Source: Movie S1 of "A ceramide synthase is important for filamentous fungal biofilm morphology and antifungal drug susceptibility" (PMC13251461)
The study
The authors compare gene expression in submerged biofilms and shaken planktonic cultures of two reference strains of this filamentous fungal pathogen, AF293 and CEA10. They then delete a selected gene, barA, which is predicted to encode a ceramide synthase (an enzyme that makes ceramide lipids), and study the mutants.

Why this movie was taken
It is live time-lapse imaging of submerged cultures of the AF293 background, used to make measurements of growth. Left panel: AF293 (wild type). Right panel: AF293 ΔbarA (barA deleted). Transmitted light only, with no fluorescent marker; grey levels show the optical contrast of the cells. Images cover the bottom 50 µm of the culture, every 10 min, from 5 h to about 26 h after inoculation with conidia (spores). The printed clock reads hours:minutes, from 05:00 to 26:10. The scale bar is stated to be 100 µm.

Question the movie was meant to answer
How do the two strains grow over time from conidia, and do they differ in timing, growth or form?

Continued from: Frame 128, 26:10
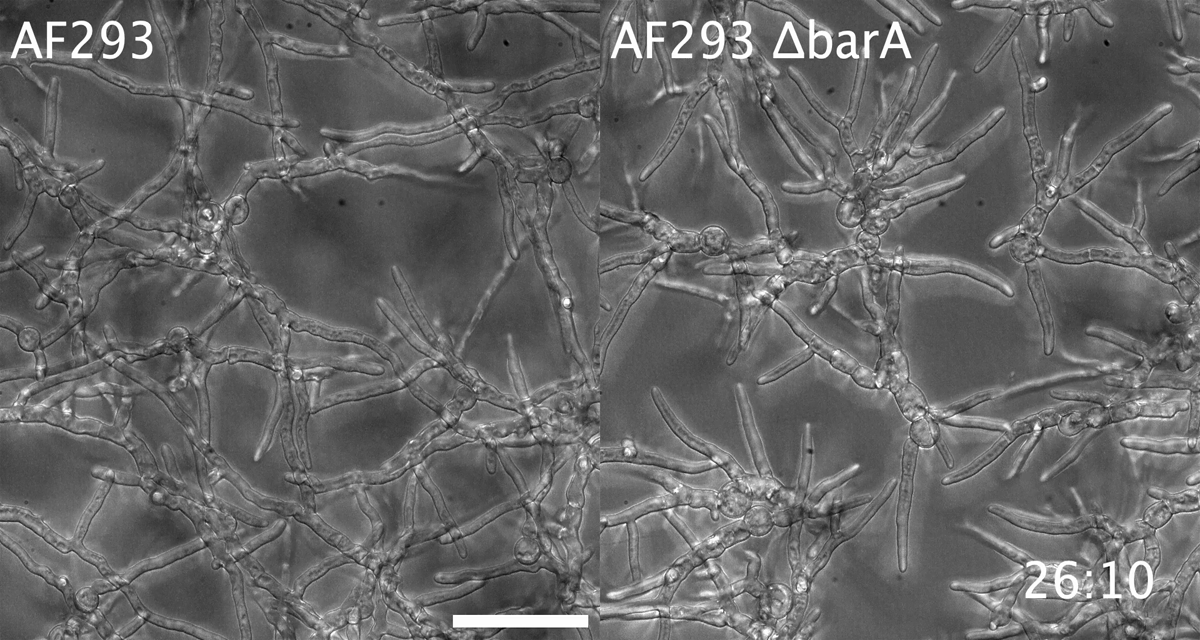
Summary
*Aspergillus fumigatus* builds a biofilm from settled conidia that swell, polarise and extend as branching hyphae. From 05:00 to about 09:30, conidia of both strains enlarge evenly. Wild-type cells begin breaking symmetry at about 09:30–10:20 and ΔbarA cells at about 10:50. By 13:00 roughly half of each strain has polarised, and by 15:40 nearly all have.

The strains then diverge. Wild-type tips advance at about 30–40 µm/h, start side branches behind the tip, first touch neighbours at about 16:20–16:40, and form an open network by 23:10. ΔbarA tips mostly cover about 10–20 µm/h, and several split at the apex, giving compact tufts; one mutant germling bursts at a tip (17:20) and again at its spore body (20:20), yet regrows. Wild-type tips slow together from about 22:00 and nearly stop by 24:30–25:00, while ΔbarA arms continue, lengthen and bring neighbouring colonies together by 26:10.

Tip extension depends on focused vesicle delivery, which altered ceramides could plausibly weaken. Neither lipids nor vesicles were imaged here.

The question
The movie answers partly. Both strains swell, germinate and branch, and apparent septa form in both, so barA is not essential for these steps. Form and extension differ clearly: at 18:20 wild-type hyphae are long while ΔbarA germlings are short and often forked, and at 23:10 a wild-type network contrasts with mutant tufts. The same contrast appears in the CEA10 pair (Movie S2), which makes a chance field unlikely. Timing differs less surely: first tubes (09:30 against 10:50) and the last of the main cohort (about 14:50 against 15:20) suggest a modest mutant delay at most. By 26:10 mutant tips outpace wild-type tips in this plane, so the rate difference depends on stage. One field per strain, out-of-plane growth and no complemented strain limit generality and causation.

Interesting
1. Wild-type tips slow in step and stall at the base, leaving a central gap open, while ΔbarA tips continue. The stall is certain, its cause is not: local oxygen or nutrients may run out, or growth may move upward. Culture density probably matters more than genotype, because both strains without drug also stop by about 18:00 in the already matted cultures of Movie S3. Test with deeper z-stacks, oxygen microsensors, fresh medium and biomass-matched cultures.

2. ΔbarA tips often split early (15:10–18:20) yet later sustain straight arms (26:10). The tip's secretory zone may be unstable at first and stabilise with age or compartment. Confidence is moderate, since few tips were followed and one wild-type tube also forks. Test by imaging tagged vesicle or polarisome proteins and sterol-rich domains, with barA complementation.

3. One ΔbarA germling bursts twice, but its septa bow into the emptied compartment and its opposite tube keeps growing, so neighbouring compartments survive. The bursts are clear, a wall defect is speculative. Test by counting bursts in many germlings, with and without osmotic support.

4. One small conidium in each strain germinates hours after its neighbours, at about 18:50–19:00 in wild type and 21:30 in ΔbarA. Staggered germination could hedge against stress, but two cells cannot show this. Test by tracking hundreds of conidia alongside spore age and trehalose content.

